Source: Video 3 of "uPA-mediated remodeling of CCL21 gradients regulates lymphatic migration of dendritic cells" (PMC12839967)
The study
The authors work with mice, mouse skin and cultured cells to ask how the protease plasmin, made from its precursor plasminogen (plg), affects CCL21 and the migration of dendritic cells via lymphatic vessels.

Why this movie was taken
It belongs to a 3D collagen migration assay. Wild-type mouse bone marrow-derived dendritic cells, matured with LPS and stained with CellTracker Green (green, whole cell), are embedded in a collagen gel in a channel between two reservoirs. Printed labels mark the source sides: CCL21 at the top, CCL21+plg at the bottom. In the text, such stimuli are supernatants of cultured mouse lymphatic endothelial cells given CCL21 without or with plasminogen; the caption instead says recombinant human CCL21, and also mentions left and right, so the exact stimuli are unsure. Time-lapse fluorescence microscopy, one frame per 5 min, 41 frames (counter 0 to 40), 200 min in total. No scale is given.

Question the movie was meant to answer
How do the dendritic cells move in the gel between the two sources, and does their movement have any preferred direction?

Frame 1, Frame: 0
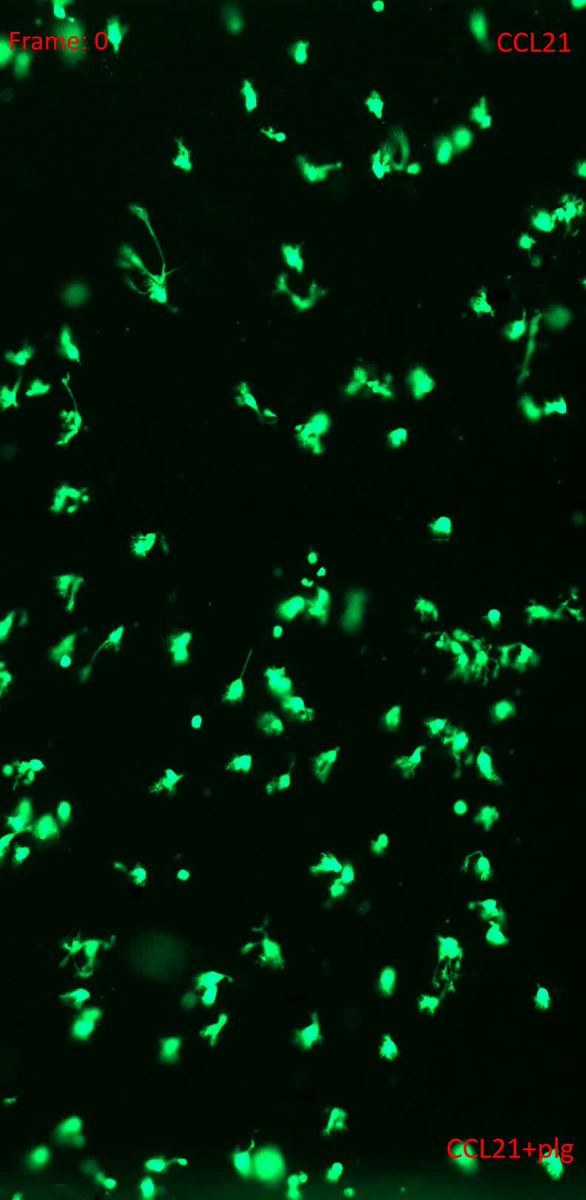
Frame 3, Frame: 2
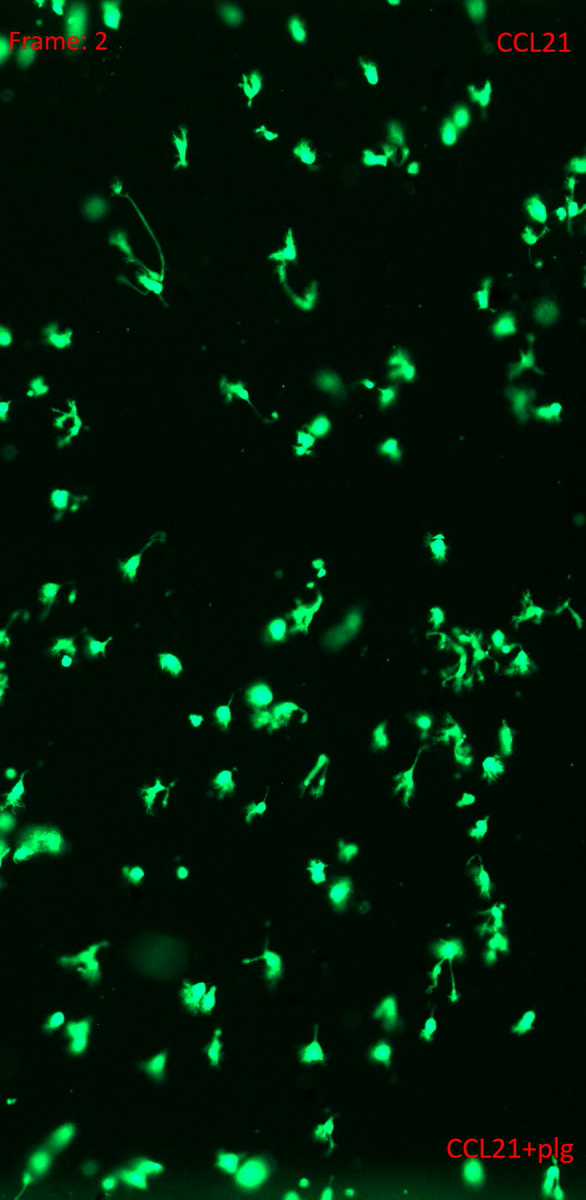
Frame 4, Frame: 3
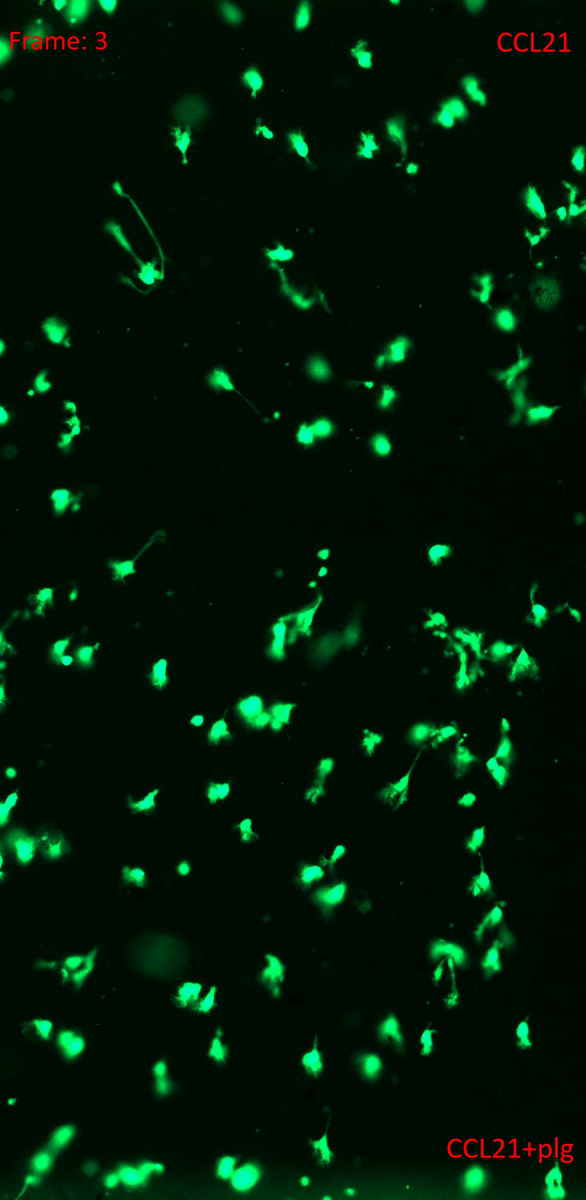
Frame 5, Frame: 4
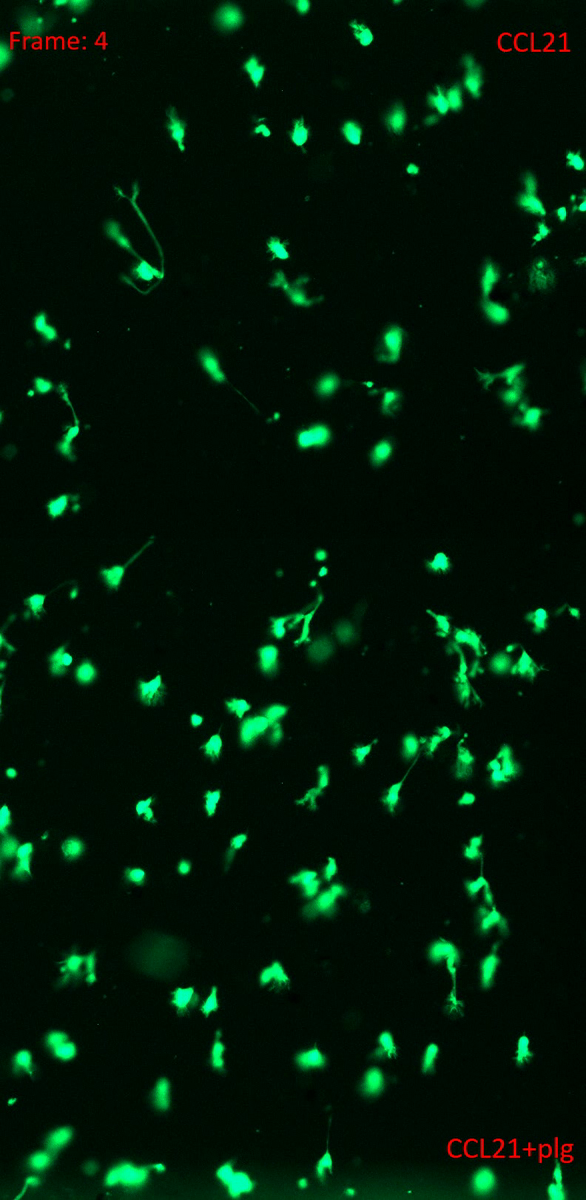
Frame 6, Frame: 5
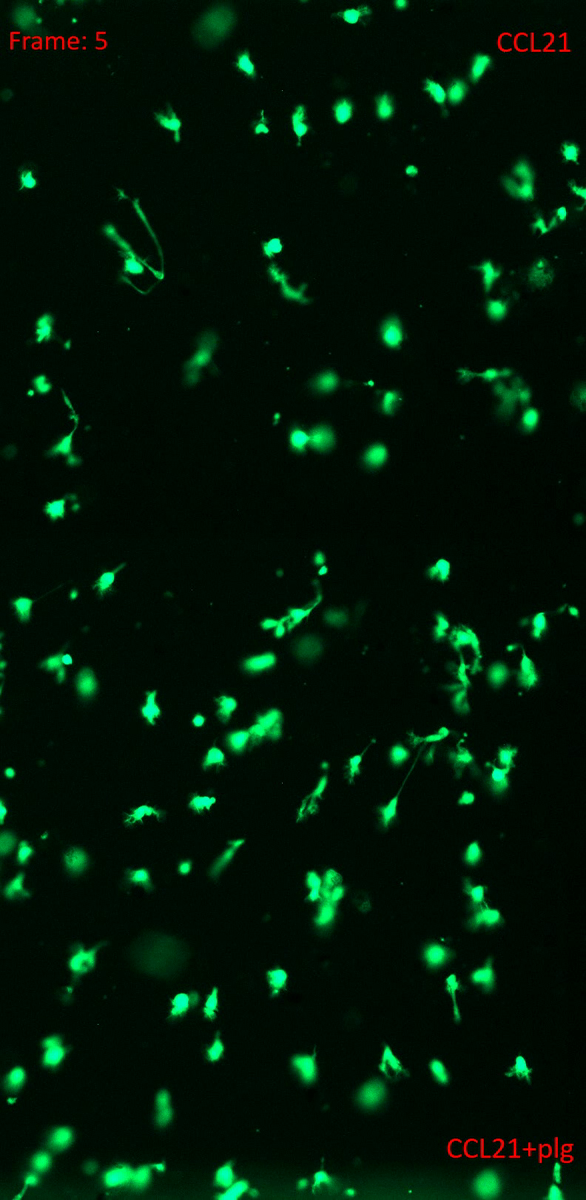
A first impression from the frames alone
Cells part toward their nearer source, but the divide lies closer to CCL21 than to CCL21+plg. Seen: from the first ten minutes, cells near each edge head for that edge, mid-gel cells mostly go toward CCL21+plg, and mixed headings lie in the lower part of the CCL21 half. Bias and step size close to each source look similar, so the sources differ in reach rather than local strength. Established: in other work, full-length CCL21 makes a steep short-range gradient in collagen, a tailless form spreads farther, and plasmin can produce such a form. Inference: the offset divide may mark where the two perceived cues balance, so its position could be a simple readout of relative gradient reach. Alternatives are uneven loading, crowd dispersal and a view not centred between the reservoirs.

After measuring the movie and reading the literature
Migrating immune cells part toward two rival sources
In one movie, dendritic cells in a gel between two sources of a guidance chemical split at a dividing line about a third of the way down the picture, with 25 of 26 cell tracks above it and 61 of 63 well below it heading for their nearer source, but the picture does not show where the middle of the gel is.

The cells do part, in this one movie. In the first hour 25 of 26 mobile tracks starting in the upper quarter of the view moved toward CCL21, and 61 of 63 starting below row 600 moved toward CCL21+plg; between rows 300 and 500 headings were mixed. The pattern is present in the first three frames. It survives 16 linker settings, time reversal, and a measure that links no cells. One dividing row missigns 9 of 115 tracks; shuffling never did better than 29. Twelve immobile objects stay put, so the gel is not drifting or swelling. Crowding is a weaker account: 71% of tracks do run down the density gradient, but just below the divide cells walk into the densest band.

The divide lies above the view centre (row 600), as the reader said, but only within rows 372-466 depending on settings, because just 11 mobile tracks start between rows 400 and 600. Bias at matched distance did not differ detectably between sides (p=0.56), in line with the reader.

The meaning of the offset is untested. There is no swapped, equal-source or source-free movie, no image of the chemokine, and no scale. The picture includes the gel edge on the CCL21+plg side but not the other. With a 1000 um gel, row 450 lies anywhere from 39% of the way across to the middle or beyond. A faint glow in the top rows hints that the missing edge may be near, which would favour a real offset.

The proposed cause is plausible. In the same chamber full-length CCL21 falls by half in 128 um and a truncated form in 339 um (PMC9234131). From those values I calculate a balance 405 um from CCL21 for a fully cleaved opposite source and 476 um for a quarter cleaved. The supernatants were taken at 4 h, when the paper's blots show mostly full-length CCL21. A twofold difference in amount would shift the line too.

The paper shows tracks toward both sources and stronger migration toward CCL21+plg, but plots every track from one origin, so the divide is not reported. Here speed and directionality did not differ by direction, while net run was longer toward plg (123 against 91 px, p=0.03), as the paper reports; the truncated CCL21 side could also shorten upward runs.

Verdict: real two-source chemotaxis of a known kind; the offset is unanchored. Imaging both gel edges with equal and swapped sources would settle it.

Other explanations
1) Longer reach of cleaved CCL21 (0.25 as main cause of a real offset). For: half-distances 128 um (CCL21) and 339 um (truncated) in the same chamber (PMC9234131); my calculation puts the balance 405 um from CCL21 for a fully cleaved opposite source, 476 for 25%, 500 for none. Against: supernatant taken at 4 h with C3 then added; Fig. 4G and its source blot show mostly full-length CCL21 at 4 h, though the assay used a scaled-up culture whose cleavage is not shown.

2) Unequal dose with equal reach (0.1). A twofold difference moves the line to 436 um. Similar bias at matched distance gives no sign of it but cannot exclude it.

3) Crowd dispersal (0.05). For: 71% of 115 tracks go down the density gradient. Against: at rows 500-600 and 600-700 only 0% and 29% do, the cosine away from neighbours is 0.08+-0.07 (n=97), and position outweighs neighbours 34 to 0.8 in a joint fit.

4) Drift, swelling or the tile seam near rows 533-539 (below 0.03). Static objects on both sides stay put; cells near it move smoothly by eye.

5) Uneven seeding. It sets how many cells go each way and leaves the divide poorly sampled.

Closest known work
PMC9234131 (opened), nearest: same chamber and microscope model; CCL21 gradient d1/2 128 um, truncated CCL21 339 um; cells in quarter 1 directional, quarter 2 weaker, quarter 4 not guided by CCL21. Same: position-dependent guidance set by gradient reach. Differs: one source, human cells. Left as new here: opposing CCL21 sources with a measurable divide, in one movie.
PMC3897492 (passages read): neutrophils between IL-8 and LTB4 oscillate or seek the distant source; here cells go to the nearer one.
PMC3084714 (abstract only): models of competing fields.
PMC3064588 (abstract only): T cells in co-existing CCL19 and CCL21 fields.
PMC5145889 (abstract only): tailless CCL21 more potent in dendritic-cell chemotaxis.

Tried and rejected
- Drift, swelling, the tile seam and crowd dispersal as causes of the parting.
- A steadily moving divide: windowed estimates overlap.
- A left-right tilt of the divide: sign changes with linker settings.
- The first strip cross-correlation returned nothing; redone in a check.
- Fixing the scale from tile height, soma size (median 16 px) or published velocity: inconsistent, so no measured distance is given in micrometres.

